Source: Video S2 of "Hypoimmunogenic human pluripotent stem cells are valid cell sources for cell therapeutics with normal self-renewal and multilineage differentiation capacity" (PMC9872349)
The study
The authors edit the human embryonic stem cell line WA09 (H9) to alter its HLA class I molecules, differentiate the edited and unedited cells into neurons, cardiomyocytes and hepatocytes, and compare the form and function of the resulting cells.

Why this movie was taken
It is one of four matching movies of cardiac cultures, one per cell line. This one shows the B2M-null line, in which both copies of B2M are disrupted to remove surface HLA class I. The cells were taken through a cardiac differentiation protocol (CHIR99021, then IWP2, in RPMI/B27 medium). It is a single-panel, transmitted-light view of living cells in a dish, with no fluorescent marker; darker and lighter areas are not labels. The file has 24 frames of 1200 by 982 pixels. The day of differentiation, frame interval and scale are not given for this movie, and no clock or scale bar is visible in the frames supplied.

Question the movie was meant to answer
What, if any, mechanical activity do cardiac cells derived from the B2M-null line show in culture?

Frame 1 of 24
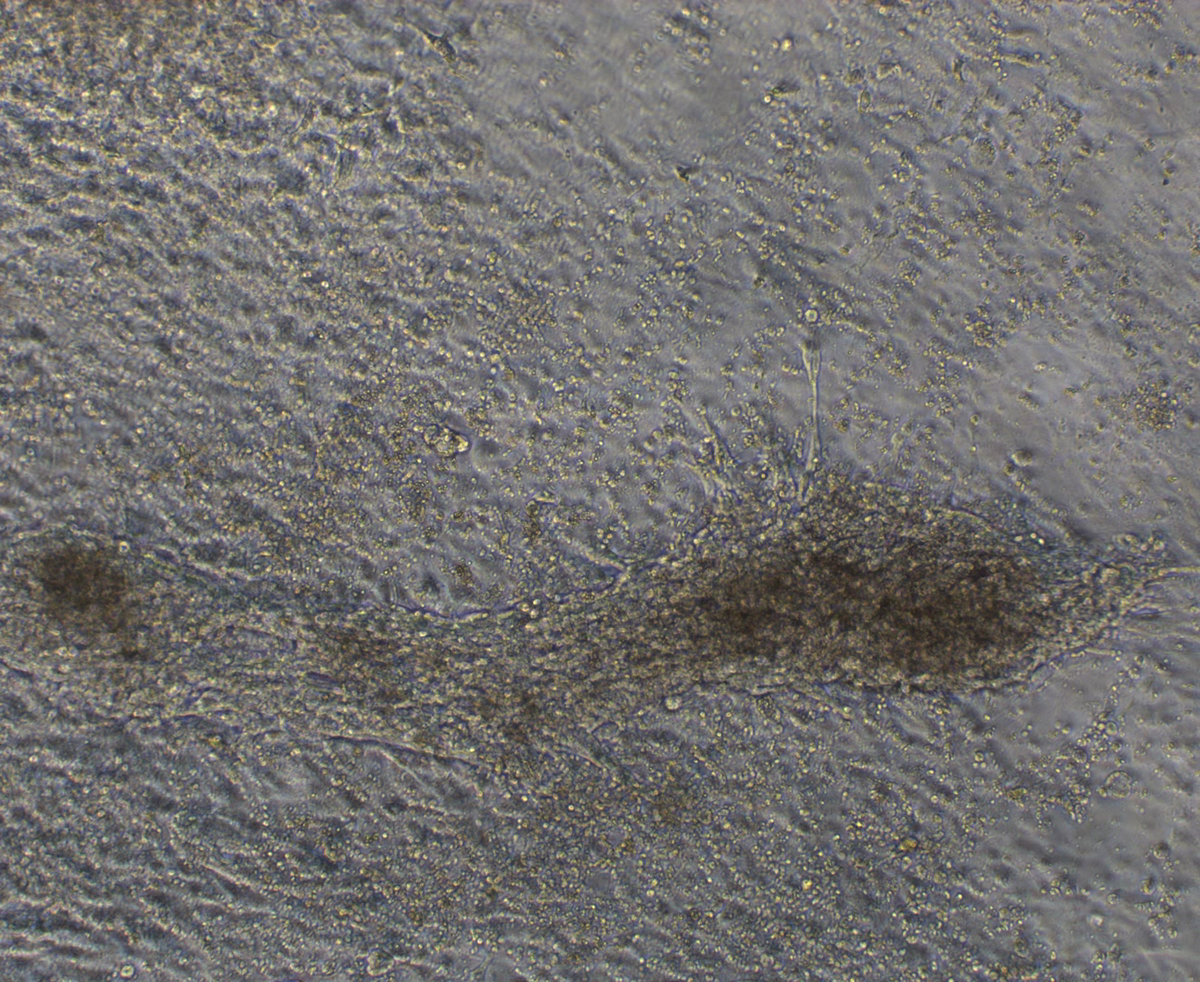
The B2M-null cells have built a thick, multilayered cord that joins a large dense mass to a smaller one, set within a thinner sheet of cells. The cores look dark because many stacked cells scatter and absorb light, not because of a marker. Elongated cells or processes run from the cord's upper edge and tapered end onto the surrounding layer, probably anchoring it, so any shortening inside should tug on its neighbours.

In this protocol CHIR99021 activates Wnt signalling to induce mesoderm, then IWP2 blocks Wnt secretion to steer it toward heart muscle. Such cultures commonly form contractile ridges among non-muscle cells, so the cord is the likeliest place for cardiomyocytes, though morphology alone cannot identify them. In working cardiomyocytes, spontaneous depolarization admits calcium, which triggers more release from the sarcoplasmic reticulum and engages actin and myosin; gap junctions spread the excitation so that the tissue shortens together.

Without β2-microglobulin, HLA class I cannot assemble stably at the cell surface. That protein has no known direct role in contraction, so the test is whether edited cells still make mechanically active muscle. The cord is intact and cohesive now, but a single frame cannot show whether it is resting, contracting or silent.

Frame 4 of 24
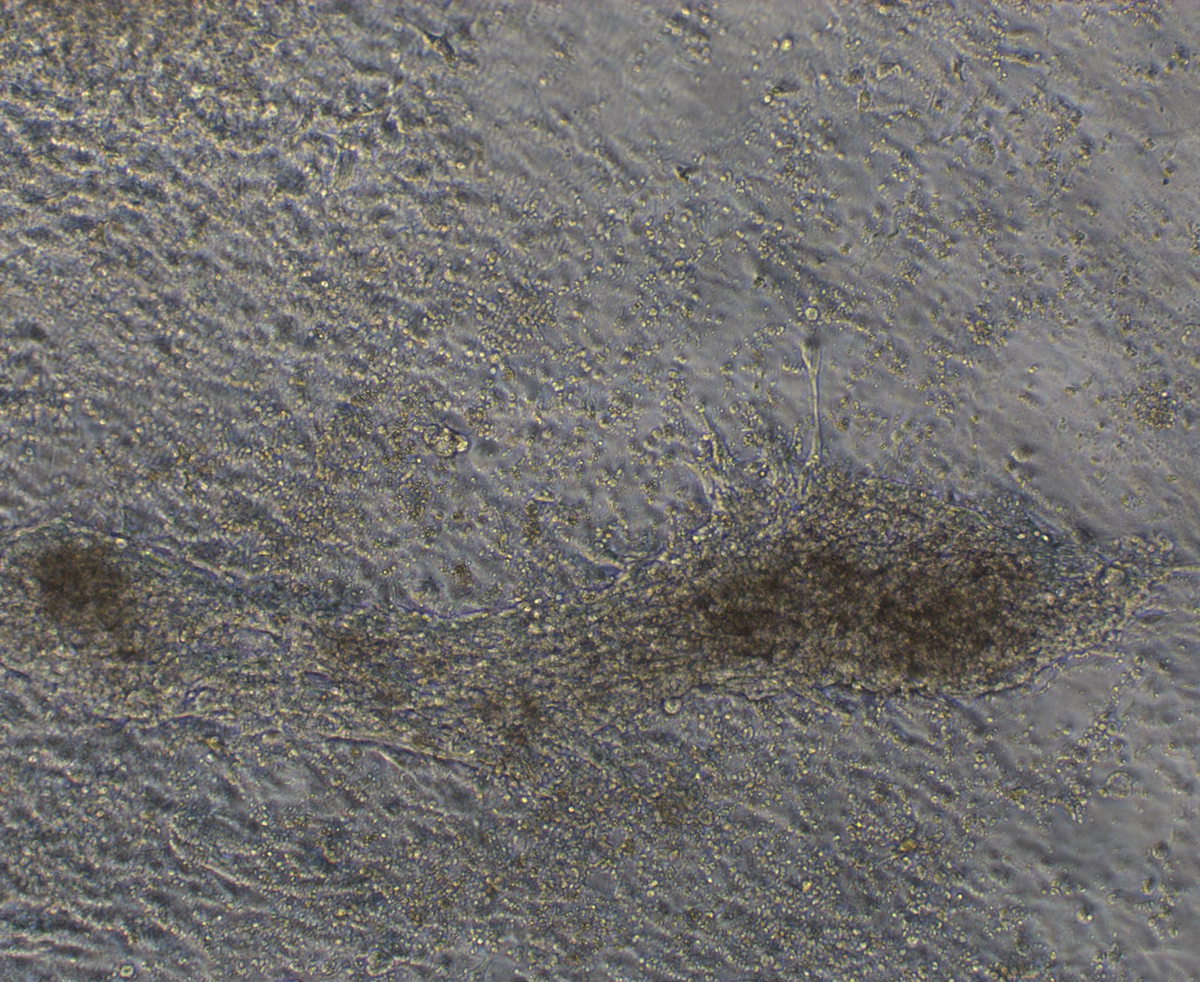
The cord relaxes: between the first two frames its cells spread outward from a drawn-in state, then hold through frame 4. The smaller mass moves away from the large one, the tapered tip moves outward, and the roots of the anchoring processes slide back away from the cord. The span from smaller mass to tip lengthens by about 0.6%. The adjoining sheet follows by a smaller amount and the distant sheet stays almost still, which argues against the whole dish drifting.

This direction makes recoil the best reading, so frame 1 probably caught the cord while it was contracted. In a cardiomyocyte twitch, calcium-activated actin and myosin pull on neighbours through cell junctions; when calcium is cleared, stretched cells and matrix draw the tissue back out. The lengthening along the bridge and around the large mass suggests that the force arises within the cord, although tugging by contractile cells outside the view is not excluded. Another inward pull, followed by the same recoil, would support spontaneous beating in these B2M-null cells.

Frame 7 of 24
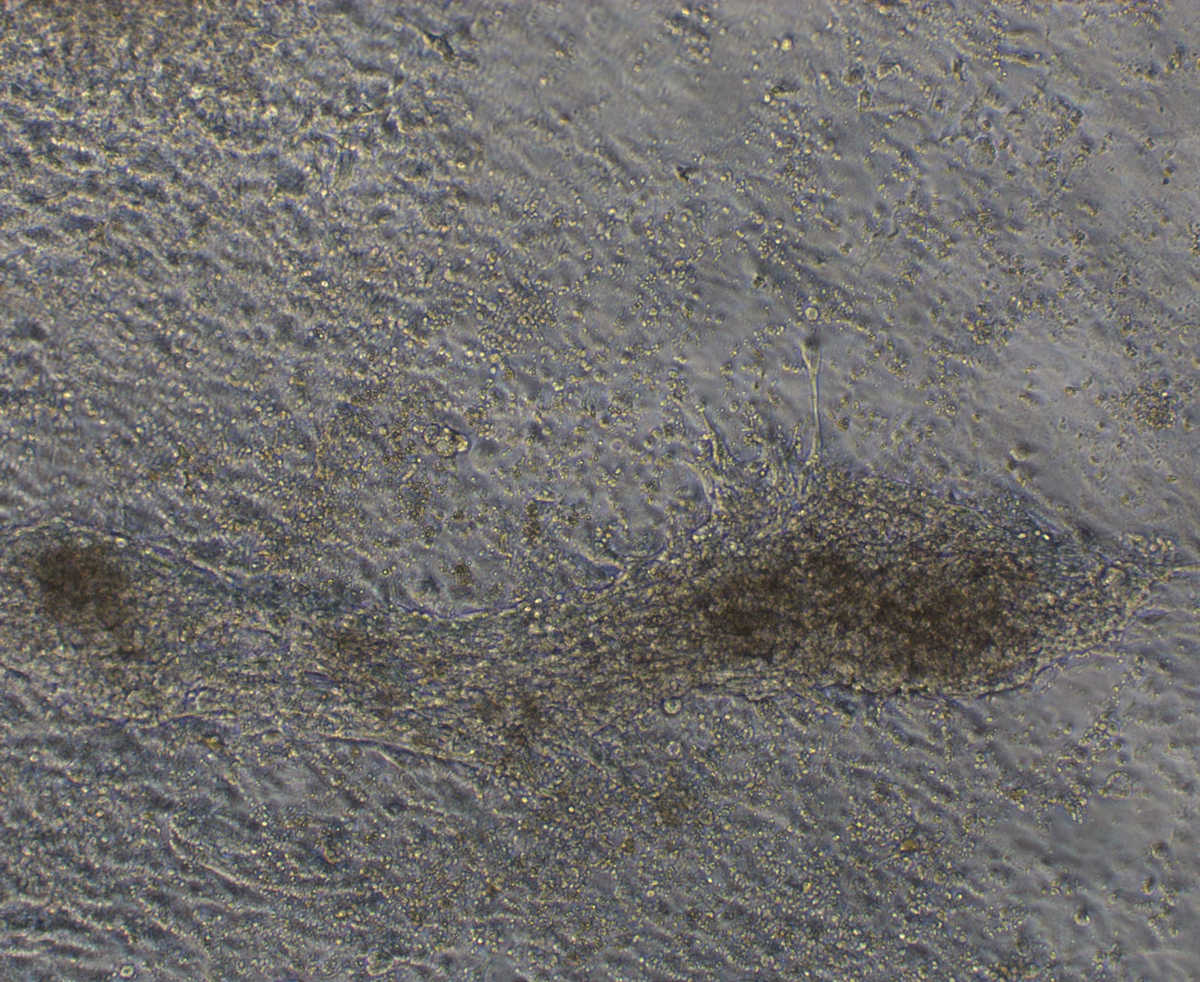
The cord contracts weakly and briefly: at frame 5 its cells draw inward, and by frame 6 they are back at their resting positions, where they stay through frame 7. The large mass moves most, its lower side pulling inward and its tapered tip shortening slightly, while the smaller mass and bridge shift only faintly in the same inward pattern. Movement is roughly a third of the opening recoil or less in much of the cord, and the distant sheet does not take part.

A self-reversing inward pull that lasts a single frame is what a cardiomyocyte twitch should look like, so it strengthens the reading of the opening shift as recoil from an earlier beat. Calcium entry and release from the sarcoplasmic reticulum probably engaged actin and myosin, and calcium reuptake and extrusion let them go. The small excursion may mean that only part of the cord was recruited, or that the frame fell early or late in a larger beat; sparse sampling cannot separate these.

Mechanical activity in these B2M-null cells has now recurred, which favours spontaneous beating over a single slip, though two events do not give a rhythm.

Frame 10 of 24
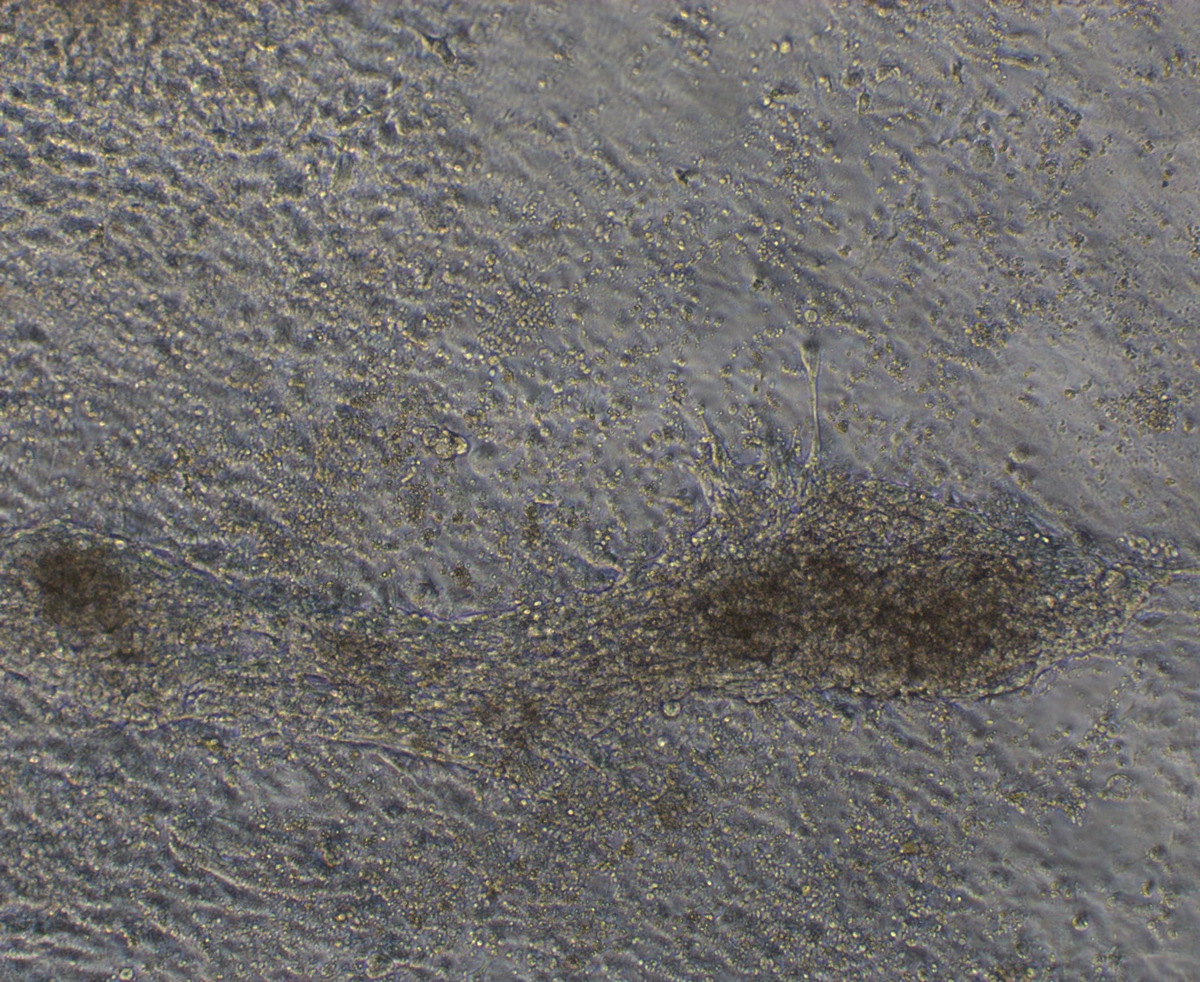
The cord is mechanically quiet through frame 10, with its masses, bridge and anchoring processes holding the same arrangement relative to each other. The whole field, cord and sheet alike, steps together by a tiny amount between frames 8 and 9; because the tissue does not deform, that is a nudge of the dish or frame and not a beat.

The cord has now rested since frame 6, longer than the three-frame rest before the weak twitch. That still fits brief contractions separated by longer rests, but beats shorter than the frame interval could be missed. If the cord contains cardiomyocytes, they are probably in diastole: calcium is low, actin and myosin are largely disengaged, and pacemaker-like cells may be drifting slowly toward threshold. In human stem-cell-derived pacemaker cardiomyocytes, the HCN "funny" current contributes to this drift [PMC8245366], and spontaneous calcium release can do so too, but neither can be seen here. A quiet gap does not show that the B2M-null cells have lost contractility.

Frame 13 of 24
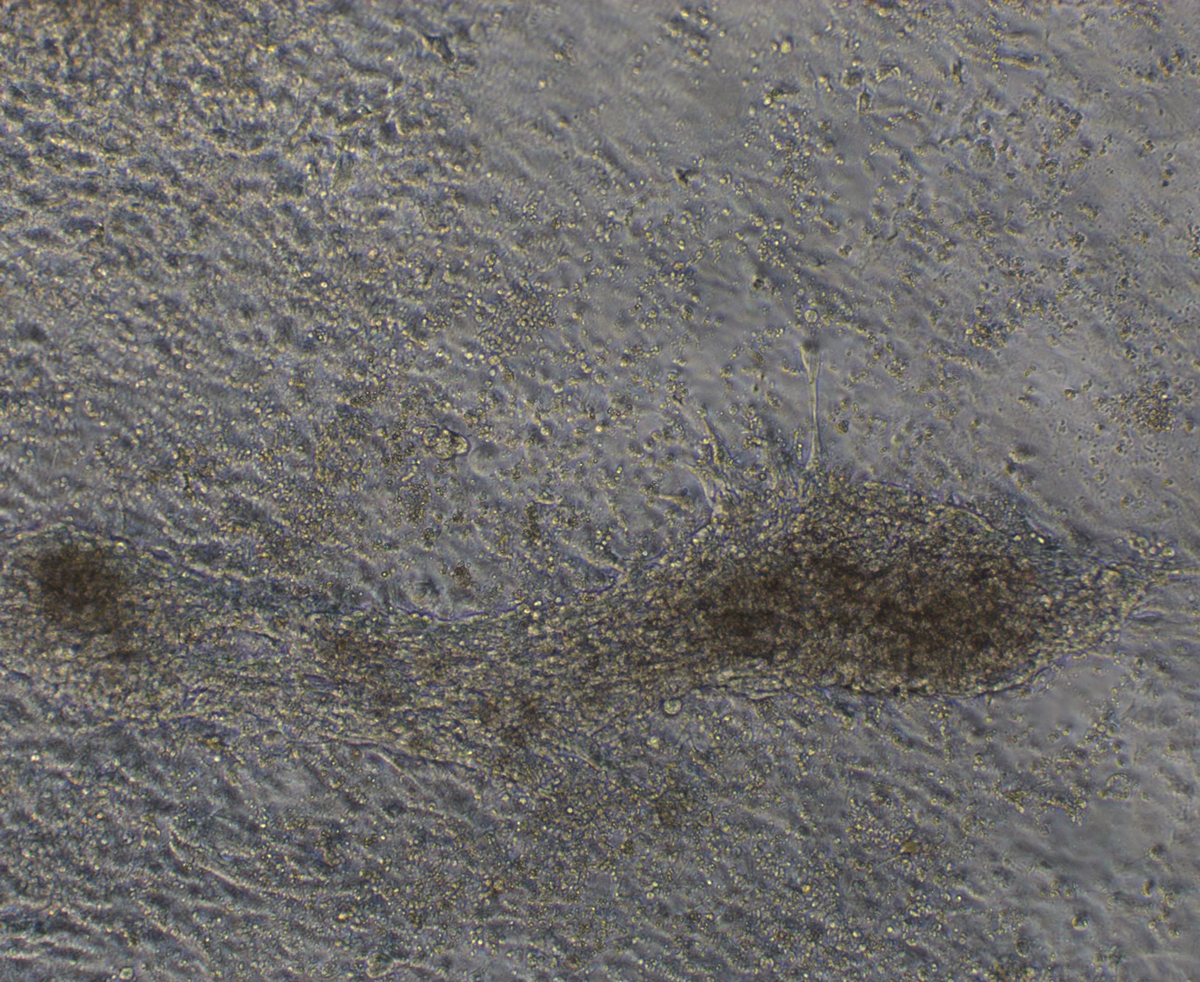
The cord contracts again: after resting through frame 11, its cells pull inward by frame 12 and are already about halfway back by frame 13. The smaller mass moves toward the large one, the tapered tip draws in from the other end, and the roots of the upper processes are pulled toward the cord, so the span from smaller mass to tip shortens by roughly 0.5%. The large mass gains a sharper upper border and both dense cores darken slightly as cells crowd together, although thick tissue moving through focus could add to the darkening. The adjoining sheet is tugged by less and the distant sheet stays nearly fixed.

The inward pull from all sides identifies this as shortening and frame 13 as partial relaxation. Probably a new action potential released calcium and engaged actin and myosin, with clearance under way one frame later. Both masses and the bridge are displaced within one frame, which fits excitation spreading through gap junctions, or simple mechanical coupling. The same pattern as the weak twitch at frame 5, seven frames earlier but larger, strengthens the case for spontaneous beating in these B2M-null cells.

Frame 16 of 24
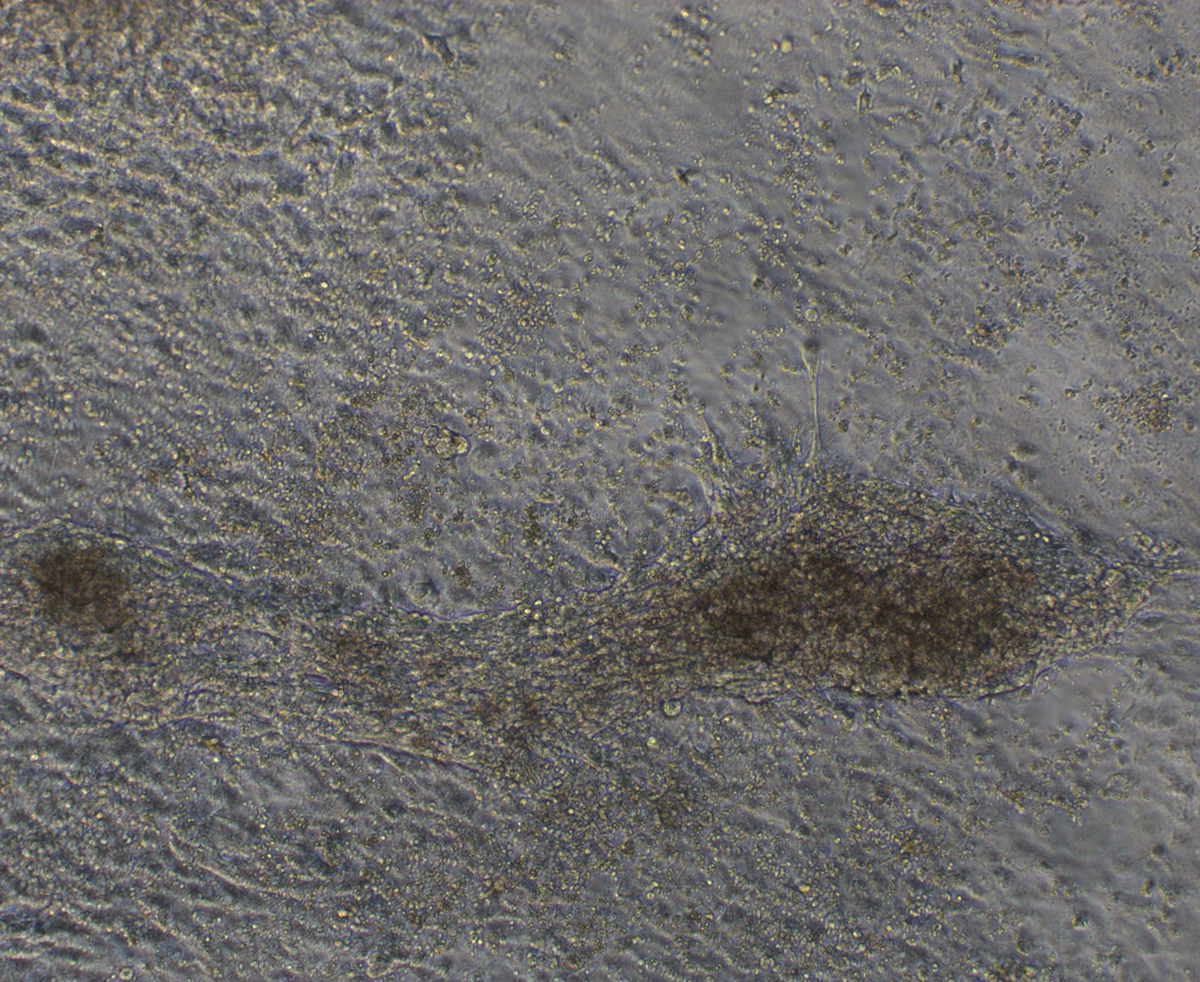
The cord finishes relaxing, completing another contraction-relaxation cycle in the B2M-null culture. The remaining half of the recoil occurs between frames 13 and 14: the smaller mass moves back away from the large one, the tapered tip extends outward and the large mass's sharp upper border softens. The tissue then rests through frame 16. The distant sheet barely moves, so the force still arises within or close to the cord.

The shortened state spanned two frames and decayed in steps, against six frames of rest before it, whereas the weak twitch at frame 5 occupied only one. The frame interval is therefore probably close to the length of a twitch, so a single frame may catch a beat at its peak or on its way down, and apparent size is a poor guide to strength. Relaxation probably follows calcium reuptake by SERCA and extrusion by the sodium-calcium exchanger, with stretched neighbours and matrix helping the tissue recoil.

Repeated inward pulls and recoils suggest spontaneous, cardiomyocyte-like beating, but without timing no rate can be given. Contraction evidently does not require B2M here if the knockout is complete, though equivalence to unedited cells remains untested.

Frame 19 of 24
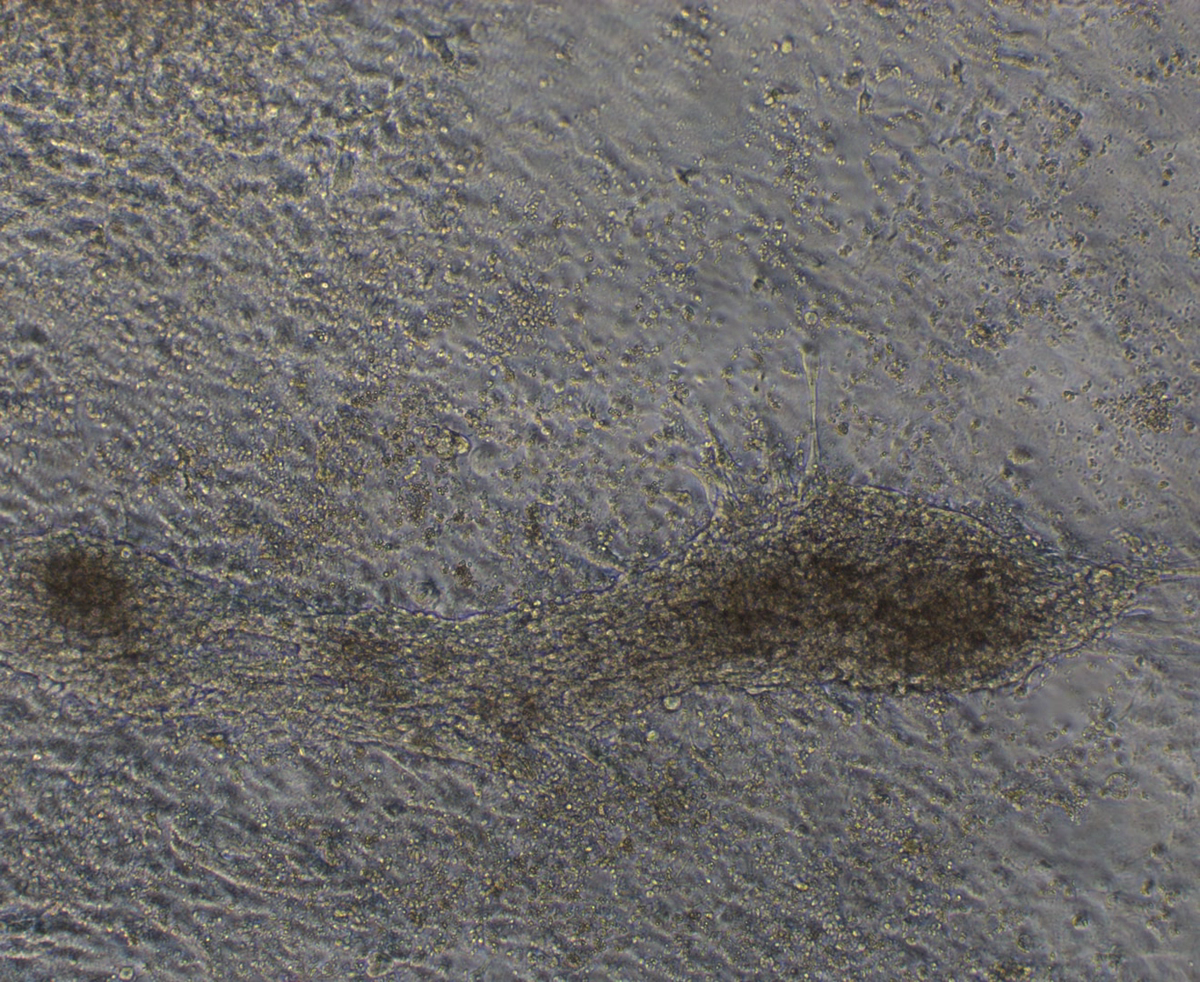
The cord contracts again, with the largest displacement so far in the B2M-null culture. It rests through frame 18, then pulls inward within one frame: the smaller mass and the tapered tip converge, shortening the span between them by about 1.4%, more than twice the change at frame 12. Cells of the bridge crowd together, the large mass gains a sharp upper border, and both dense cores look darker and more compact. The adjoining sheet is visibly tugged toward the cord while more distant cells hardly move, as expected if the cord generates the force and its neighbours are pulled passively.

The return of the same deformation makes spontaneous beating the best explanation. Probably a new action potential has triggered calcium release and re-engaged actin and myosin, with gap junctions recruiting the cord within one frame. The larger excursion may reflect stronger or more complete recruitment, or simply a frame that fell nearer the peak of the beat.

This contraction comes seven frames after the previous one, which itself came seven frames after the weak twitch at frame 5. That spacing hints at a rhythm, but beats could be missed between frames, so regularity is not established. Release has not yet been seen.

